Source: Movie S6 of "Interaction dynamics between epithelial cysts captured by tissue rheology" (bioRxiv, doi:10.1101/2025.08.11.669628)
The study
The authors grow pairs of MDCK (dog kidney epithelial) cysts, each a fluid-filled lumen enclosed by a single cell layer, from single cells trapped in neighbouring microfabricated cavities (17 µm wide, 15 µm apart) under Matrigel. They film how neighbouring cysts interact, vary cell-cell adhesion using E-cadherin knock-out cells, and measure the mechanical properties of the cysts.

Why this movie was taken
It shows a mixed pair, one wild-type cyst and one E-cadherin knock-out cyst, filmed from day 2 after seeding. The wild-type cyst (top in the first frame) carries H2B-mCherry (nuclei and chromosomes, magenta) and ZO1-mNeonGreen (a tight-junction protein, green). The knock-out cyst (bottom) carries only H2B-mNeonGreen (nuclei and chromosomes, green), so green means junctions in one cyst and nuclei in the other. Single panel, Z-projection, so cells at different depths overlap. The printed clock is in hours, 0 to 39, over 40 frames (about 1 h apart). Scale bar 20 µm.

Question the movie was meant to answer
When a wild-type and an E-cadherin knock-out cyst grow side by side, how do the two cysts and their cells behave relative to each other over time?

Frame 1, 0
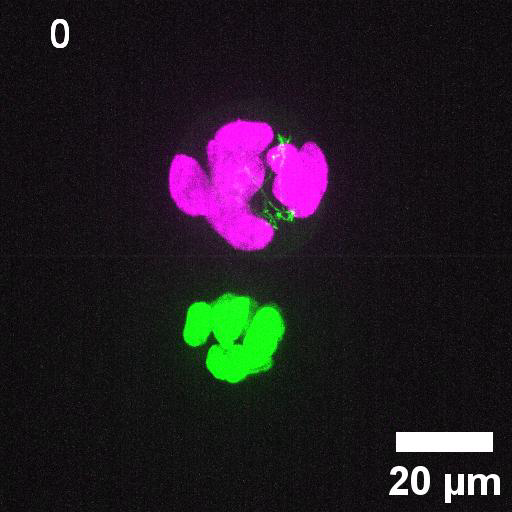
Two small MDCK cysts are starting life as neighbours, each descended from cells trapped in its own microcavity under Matrigel. MDCK cells in matrix are known to polarise with their basal side facing out and their apical side facing in. E-cadherin adhesion holds neighbours together, ZO-1 tight junctions seal the apical borders, and ion transport draws water into the lumen, while division enlarges the wall. The wild-type cyst reports both nuclei and ZO-1, whereas the knock-out cyst reports nuclei only, so its junctions and lumen must be inferred from how its nuclei are arranged. The pairing asks whether losing E-cadherin in one partner changes how the two grow, press on each other, or keep their cells separate.

At this point the wild-type cyst is the larger, with roughly six to eight overlapping nuclei spread over about 33 µm. Its cells have already assembled ZO-1 into fine strands and clusters bordering a nucleus-free gap, probably where apical surfaces enclose a small lumen. The knock-out cyst packs about five or six nuclei into some 20 µm, with no obvious central cavity, although projection could hide one. About 9 µm separates the nearest nuclei of the two cysts; their unlabelled cell edges may lie closer, so contact cannot be judged yet.

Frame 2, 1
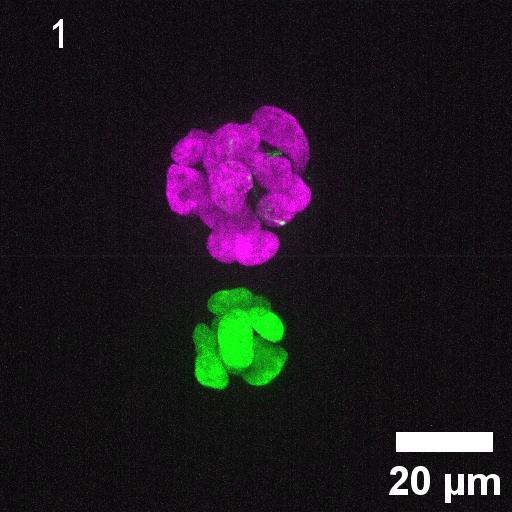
The wild-type cells are rearranging within their cyst, and the two cysts' nuclei now face each other across a narrower gap. The wild-type nuclear cluster has gone from about 33 µm wide and 27 µm tall to roughly 30 by 33 µm, so it has changed shape more than it has grown. Two overlapping nuclei now lie on the side facing the knock-out cyst, and the nucleus-to-nucleus gap has fallen from about 9 to 5 µm. Cell migration or rotation of the whole cyst, known in MDCK cysts in matrix, could do this within an hour. Contact is still unproven.

About eleven or twelve wild-type nuclei can now be separated; my earlier count was probably low because saturated signal merged them. Some may be new daughters, but no mitotic figure is visible. The knock-out nuclei have also shifted, with several around one central nucleus, which shows no clear lumen. Fainter ZO-1 does not establish junction loss, since nuclear signals dimmed too; patches still border the wild-type gap.

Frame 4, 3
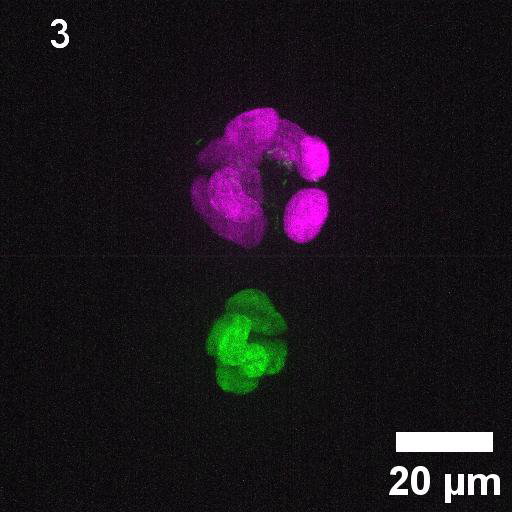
A wild-type cell probably entered mitosis during this interval: at clock 2 its H2B-mCherry formed a bright, ragged mass beside the lumen-like gap, as condensed prometaphase chromosomes would. By clock 3 that figure is gone and two bright, smooth nuclei occupy the same side of the cyst. They could be its daughters, but they differ in projected size and bright neighbours were already there, so the division cannot be confirmed.

The wild-type nuclei now form a rounder ring, about 29 µm across, around a clearer central space. Scattered ZO-1 at its edge fits apical junctions around a small lumen. Only seven or eight nuclei are distinguishable, but overlap hides others, so the fall from eleven or twelve need not mean that cells were lost.

The knock-out nuclei keep swapping positions but remain one compact cluster without a clear cavity. The gap between the cysts' nuclei reopens to about 8 µm, so the earlier approach was transient repositioning, not steady convergence.

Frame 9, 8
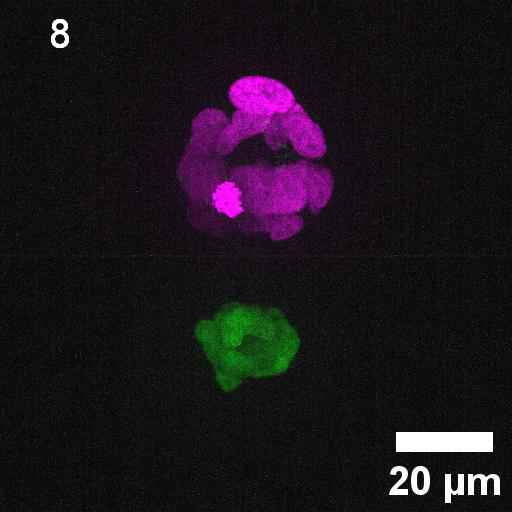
A wild-type cell is now in mitosis. Its H2B-mCherry has compacted into a bright, knobbly mass about 6 by 7 µm, which fits chromosomes in prometaphase, or a metaphase plate seen face-on. This figure is much clearer than the suspected one at clock 2, and it appeared within the last hour. Division supplies cells to the cyst wall, and roughly ten nuclei now seem to surround the cavity, although overlap keeps that count uncertain.

The wild-type nuclei kept changing places, and their central gap narrowed before reopening as a slit about 13 µm long, with faint ZO-1 at its edge. Their outline varies hour to hour but now reaches about 32 by 34 µm, suggesting modest growth.

The knock-out nuclei also rearranged, forming a ring around a dark centre at clocks 4–5, so a small lumen is now more plausible than I judged. Loss of E-cadherin has not scattered these cells. The nuclear gap between cysts fluctuates between about 8 and 13 µm, showing no sustained approach.

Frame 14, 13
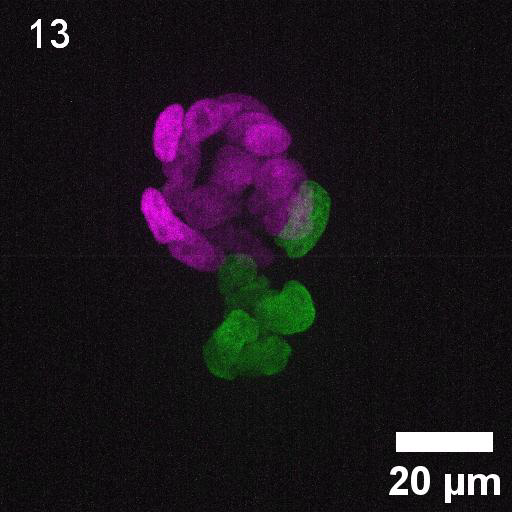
The two cysts have now made contact, and their cells are beginning to mix. At clock 12 a knock-out nucleus left its cluster and lay against the near side of the wild-type cyst, overlapping a wild-type nucleus. By clock 13 a knock-out nucleus, probably the same one, sits on the wild-type cyst's flank, some 13 µm further round, and others bridge the former gap.

The wild-type rim nuclei show almost no net turn over that hour, whereas the knock-out nucleus advances about 50° around them. It therefore probably moved along the wall under its own traction and was not carried by a turning cyst. Projection cannot show whether it joined the wall or lies on its outer surface. Without E-cadherin, knock-out cells probably hold one another weakly enough for one to leave, so my remark that they had not scattered no longer holds.

Beforehand, wild-type cells kept dividing: two compact chromatin masses about 13 µm apart at clock 9, possibly separating sisters, then a prometaphase-like figure facing the knock-out cyst at clock 10. Such growth probably helped close the gap.

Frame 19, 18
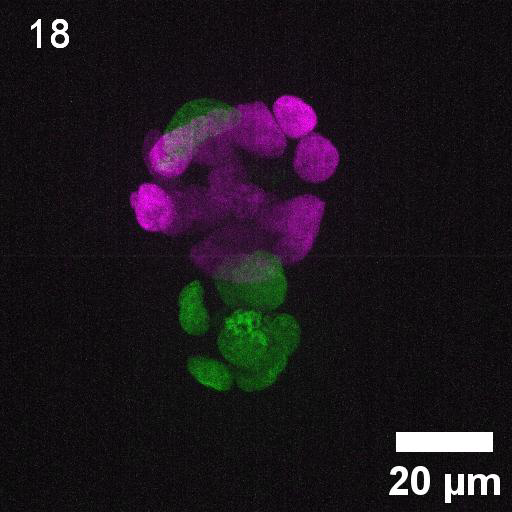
The escaped knock-out cell is travelling around the wild-type cyst, past wild-type nuclei that largely stay where they are. Its nucleus moves from the flank, over the far pole and down the opposite side, about 150° in 5 h, at roughly 9 µm per hour until clock 17 and then more slowly. Over the same hours a bright group of wild-type nuclei on that opposite flank stays within about 25° of its starting place, and the rim as a whole shows no sustained turn in the same sense. This favours migration along the wild-type wall over transport by a rotating cyst. The nucleus stays curved along the cyst's rim, as a flattened cell on its outer surface would, but projection cannot exclude a cell wedged within the wall.

The other knock-out cells stay behind, although one still overlaps the wild-type cyst's base. My scattering remark should be limited to one cell.

Knock-out cells are also proliferating. At clock 17 a metaphase plate stood at the cyst's edge; by clock 18 two smooth nuclei flank that site about 14 µm apart, probably its daughters. Clumped chromatin nearby suggests another cell entering mitosis. The wild-type cyst has widened from about 36 to 44 µm.

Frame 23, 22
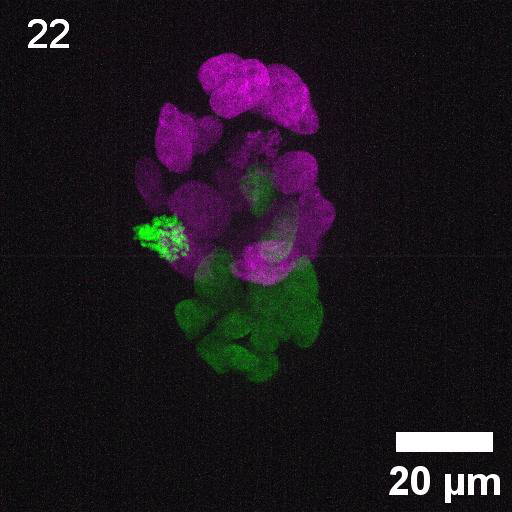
Part of the wild-type wall is now turning, and more knock-out cells mingle with it at the base. A bright wild-type nucleus slides from mid-flank to the base, some 29 µm between clocks 18 and 21, with the nucleus above it shifting the same way. On the opposite flank knock-out nuclei move up from the base in the matching sense; two overlap the wild-type cyst at clock 22, one about 14 µm beyond the base. The turning wall may be drawing these cells along, so scattering is no longer limited to one cell, although projection hides whether any has joined the wall.

The first knock-out cell to leave is not locked to this turning. Its chromatin condensed by clock 19, and it stayed near the far pole until clock 20 while flank wild-type nuclei moved on. It then shifted about 20 µm in one hour, further than the wild-type nuclei beside it, and lay low on the flank by clock 22. Its chromatin stays clumped throughout, with no plate or separating sisters. MDCK mitosis usually takes about an hour, so this cell is probably stalled in prometaphase or dying. A rounded mitotic cell crawls poorly, so neighbours may have pushed it.

A wild-type cell reached prometaphase at clock 21, with scattered chromosomes. The wild-type cyst has lengthened along the pair's axis, from about 38 to 48 µm, without widening.

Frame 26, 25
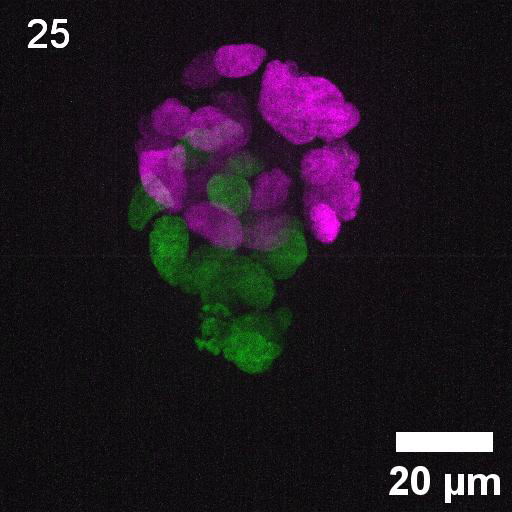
The wild-type wall is proliferating quickly while more knock-out cells mingle with it. At clock 23, two narrow H2B plates faced each other about 15 µm apart, as sister chromosome sets do in late anaphase or telophase; the prometaphase cell seen at clocks 21–22 is the likely parent. By clock 24 another cell was in prometaphase, and two nuclei near the far pole had speckled chromatin, probably prophase.

About five knock-out nuclei now overlap or flank the wild-type cyst, up from two, while the remaining knock-out group tapers. Weak cohesion, crawling and pushing by moving neighbours could each drive this transfer, though projection still hides whether cells have joined the epithelium.

The condensed knock-out cell apparently left the wild-type cyst, its chromatin lying outside the knock-out cluster at clock 23, about 25 µm from where it was an hour before. It was therefore probably on the outer surface. Similar bright chromatin skirted the far knock-out pole at clock 24. By clock 25 no mass of that brightness remains, only dim beaded fragments. If they are the same cell's remains, death is now likelier than a mere stall.

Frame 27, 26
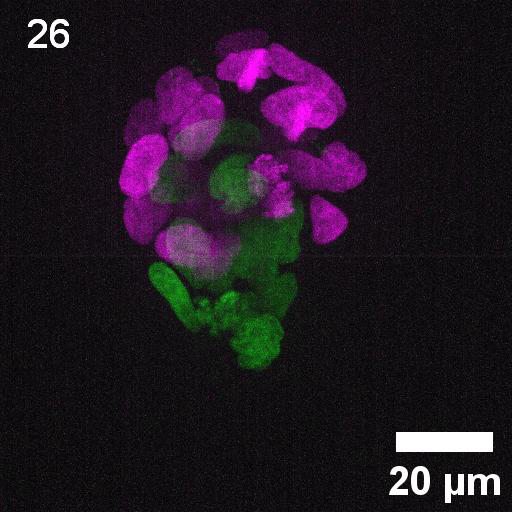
The wild-type wall is in a burst of division. Near its far pole, where I suspected two prophase nuclei at clock 24, two dense H2B bars now stand roughly parallel, each about 8 µm long and about 15 µm apart. They could be separated sister chromosome sets in anaphase or telophase. Their oblique alignment and the two earlier prophase candidates equally allow two metaphase plates seen edge-on, and projection leaves this open. Deeper in the cyst, a wild-type nucleus that was smooth at clock 25 has become clumped and irregular, as in prometaphase, right beside a knock-out nucleus.

Four or so knock-out nuclei still overlap the wild-type cyst, so mixing persists without clear further gain. At its base, one knock-out nucleus is drawn out to about 16 by 5 µm along the group's edge, probably squeezed or sheared by moving neighbours. The beaded knock-out chromatin persists nearby, which favours a dying cell over normal mitosis.

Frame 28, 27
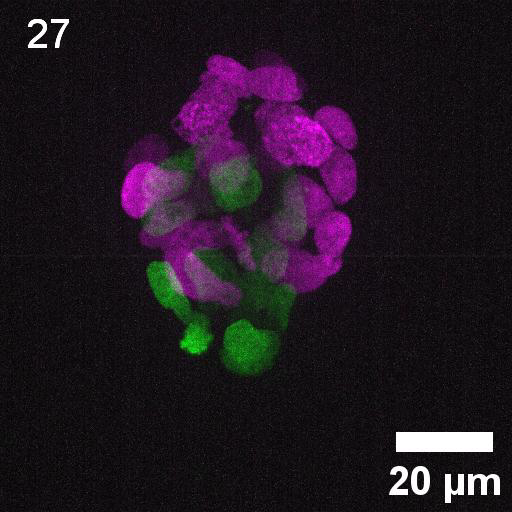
The wild-type wall is completing one set of divisions and preparing the next. Both H2B bars near the far pole have gone, leaving several compact, smooth nuclei there and along the adjoining flank. Two adjacent, similar pairs among them would suit four daughters of two metaphase cells slightly better than one anaphase, but no separation was caught. The prometaphase figure deeper in the cyst has given way to a narrow plate about 11 µm long, some 13 µm nearer the base. It is probably the same cell, now in metaphase and displaced within the cyst; the rim nuclei show no clear net turn that would have carried it. Two large nuclei have become speckled, probably in early prophase.

Wild-type nuclei now reach about 6 µm further into the knock-out group without the cyst lengthening, so the wall is shifting over its neighbour. About five or six knock-out nuclei overlap it, and only about four remain mostly outside. The beaded knock-out chromatin has probably collapsed into a bright clump about 6 µm across, which strengthens the case for a dying cell.

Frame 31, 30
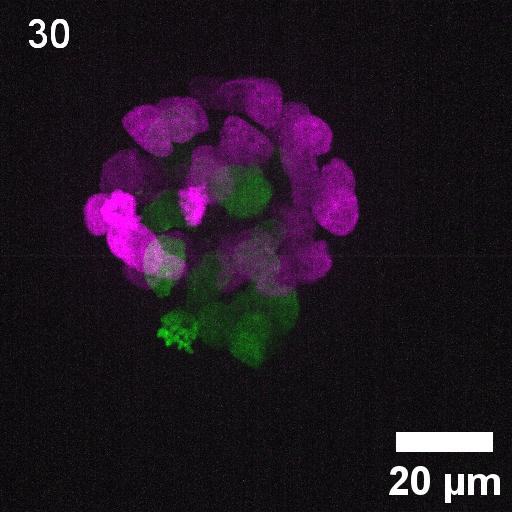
The wild-type wall keeps dividing while the joined cysts compact toward one rounder body. One of the two speckled nuclei from clock 27 apparently completed mitosis by clock 28, leaving two bright compact daughters about 12 µm apart around its former position. By clock 29 another wild-type cell was in prometaphase, its chromosomes scattered over some 11 µm. At clock 30 a dense H2B body about 5 by 8 µm lies almost at that site, probably its metaphase plate, although brilliant chromatin at the nearby flank could include a separated sister set.

After narrowing at clock 28, the pair shortened from about 69 to 60 µm and broadened from about 42 to 57 µm. Shared tension and crowding could drive this rounding. Knock-out nuclei remain interspersed, with a group still at the base.

The condensed knock-out clump opened into discrete, chromosome-like rods at clocks 29–30, so it looks more like a mitotic cell than a dying one. It carries only about a quarter to half of the H2B signal of the mass seen at clocks 21–23. A second knock-out cell entering mitosis here is therefore at least as likely as one cell arrested throughout.

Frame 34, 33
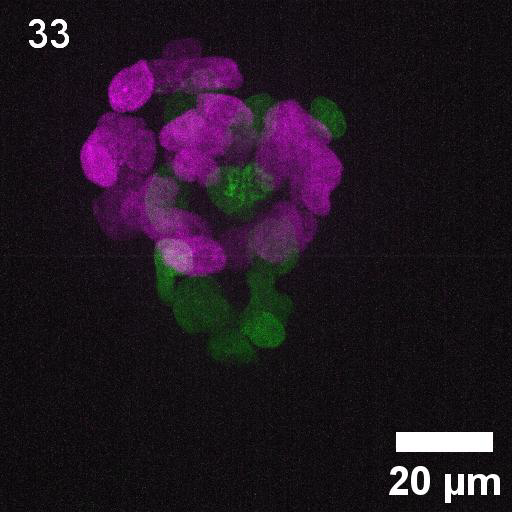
Knock-out cells are now spread around the wild-type wall, and one deep among its nuclei is entering mitosis. Its smooth nucleus became coarse chromosome threads by clock 33, as in late prophase or prometaphase, so mixing has not stopped it cycling without E-cadherin. Another knock-out nucleus appeared on the outer flank near the far pole, probably after crawling or being squeezed out from beneath wild-type nuclei.

The condensed knock-out chromosomes at the base were gone by clock 31, leaving only smooth nuclei nearby. Division, slippage out of mitosis, or departure from view could each explain this; no separating daughters were caught.

The dense wild-type plate also disappeared by clock 31. Two compact nuclei about 7 µm apart at clock 32 may be its daughters. A bright flank nucleus slid toward the base, while the wild-type nucleus above it, near the far pole, stayed put at clocks 31–33. Neighbouring wild-type cells are therefore shifting past one another, with no sign that the wall turns as a unit.

The pair lengthened again to about 68 µm, mostly in the last hour, so the rounding I described was transient.

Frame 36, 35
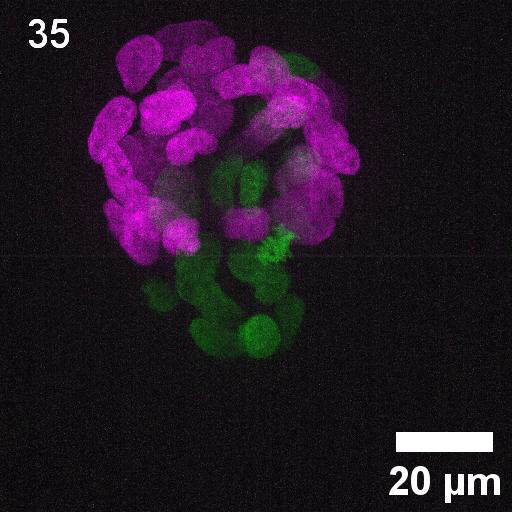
Wild-type and knock-out cells both keep dividing within the joined, mixed body. A wild-type cell near the base went through mitosis: its chromosomes formed an open ring of rods at clock 34, as in prometaphase. By clock 35 two compact nuclei flank that site about 14 µm apart, probably its daughters.

The condensing knock-out cell seen at clock 33 is harder to follow. Two smooth knock-out nuclei lie side by side near its former place, which could mean division. But a clumped knock-out figure about 10 µm away at clock 34 could equally be the same cell, displaced. Another knock-out figure, ragged as in prometaphase, appears at the base by clock 35, so knock-out proliferation continues whichever reading is right.

A knock-out nucleus moves along the far pole by about 30° in two hours, while the wild-type rim shows only a few degrees of net turn. It is probably creeping over the wild-type wall, although a local shift of the wall could help. Wild-type nuclei now align along the rim, but most visible knock-out nuclei remain at the centre and base, so mixing is incomplete.

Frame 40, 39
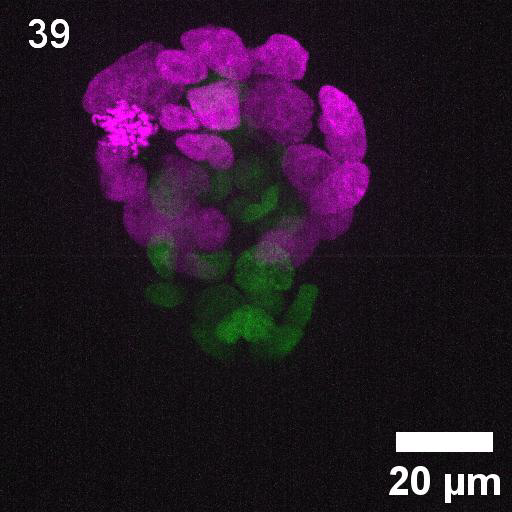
Both cell types are still cycling, and their arrangement is largely holding. A wild-type flank cell enters mitosis: its H2B is beaded at clock 38, as in prophase, and by clock 39 its chromosomes scatter over about 13 µm, as in prometaphase.

Among the knock-out cells, condensed figures appear on one side of the base at clock 35, across it at clock 36 and beside wild-type nuclei at clock 37. They may be one displaced, slow-dividing cell or several cells. Two knock-out nuclei about 10 µm apart near the last site could be daughters, but no separation was caught. A large knock-out nucleus at the base has coarse chromatin at clock 39, perhaps in early prophase.

Most of the wild-type rim keeps its pattern from hour to hour, and several nuclei near the centre barely move over four hours, so there is no coherent turning. The knock-out nucleus on the far pole nevertheless advances another 50° or so, again moving relative to the wild-type wall.

The result is one joined, incompletely mixed body about 69 µm long. Wild-type nuclei line most of its rim, while knock-out nuclei run from the base through the centre to the far pole. Projection leaves a shared epithelium or lumen unproven.

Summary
MDCK cysts grow by division while polarised cells normally enclose a fluid-filled lumen. At clocks 0–8, wild-type nuclei surrounded a small ZO-1-bordered gap. Knock-out nuclei stayed compact, with a possible lumen from clocks 4–5. The gap between the two sets of nuclei fluctuated until clocks 12–13, when a knock-out nucleus moved onto the wild-type flank and others bridged the space. That nucleus then travelled about 150° around the wild-type cyst by clock 18, while the wild-type rim nuclei showed no matching turn. Part of the wild-type wall did turn at clocks 18–21, but this cell did not follow it. More knock-out cells mingled with the wild-type cyst, about two at clock 22 and five at clock 25. Both cell types divided, with especially frequent wild-type mitoses around clocks 23–30. The joined body rounded temporarily at clock 30, then lengthened again. At clocks 33–39 another knock-out nucleus crept across the far pole over a nearly stationary wild-type rim. By clock 39 the body was about 69 µm long, with wild-type nuclei along most of its rim and knock-out nuclei from the base through the projected centre to the far pole. Migration of weakly cohesive knock-out cells over the wild-type wall probably drove most of the mixing.

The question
The movie answers this partly. The cysts start separate (clocks 0–8), come together at clocks 12–13, and their cells intermingle without fully mixing (clocks 25, 30 and 39). Individual knock-out cells travel around or over the wild-type cyst, while a knock-out group persists at the base. Wild-type cells shift over the knock-out group around clock 27, but do not scatter singly to the same extent. Both populations keep dividing. The authors' legend likewise says that knock-out cells move around the wild-type cyst, and relates this to the higher tension they measured in wild-type cysts; the movie itself does not report tension. In their wild-type pair (Movie S1), the cysts touch at about clocks 18–21 yet remain two recognisable nuclear rings to clock 41, although identical labels would hide a few exchanged cells. The projection cannot show whether the mixed pair's cells share an epithelium, a lumen or only overlapping surfaces. One pair of each kind cannot establish that E-cadherin loss causes the mixing.

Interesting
1. A single knock-out cell moves relative to the wild-type wall. Its nucleus advanced roughly 30° per hour (clocks 13–18), while bright wild-type flank nuclei stayed within about 25° overall. I am fairly sure the cyst did not simply carry it; crawling is the likely means, but hourly frames and projection leave some doubt. Three-dimensional tracking with membrane labels, and inhibiting Rac or myosin in the knock-out cells alone, would test this.

2. Condensed knock-out chromatin was present from about clocks 19 to 30, ending as chromosome-like rods. Its signal fell sharply at clock 25, so a first stalled or dying cell followed by a second mitotic one is at least as likely as one long arrest. Confidence is low. Imaging every few minutes with spindle and caspase reporters, in knock-out, rescued and wild-type cysts, would separate these.

3. The final arrangement may reflect adhesion- or tension-based sorting. Differential adhesion predicts that weakly cohesive cells cover stronger ones, and knock-out cells did move around the outside early on. Yet wild-type nuclei later occupied most of the rim. In mouse embryonic stem cell aggregates, E-cadherin-deficient cells first surrounded wild-type cells, but by 48 h most aggregates had a wild-type shell instead [PMC7788919]; whether MDCK cysts do this is a guess. Knock-out nuclei in the projected centre could also lie on the upper or lower outer surface, or fill the lumen. Confidence is low. Optical sections with podocalyxin and laminin staining, plus E-cadherin rescue, would distinguish these.

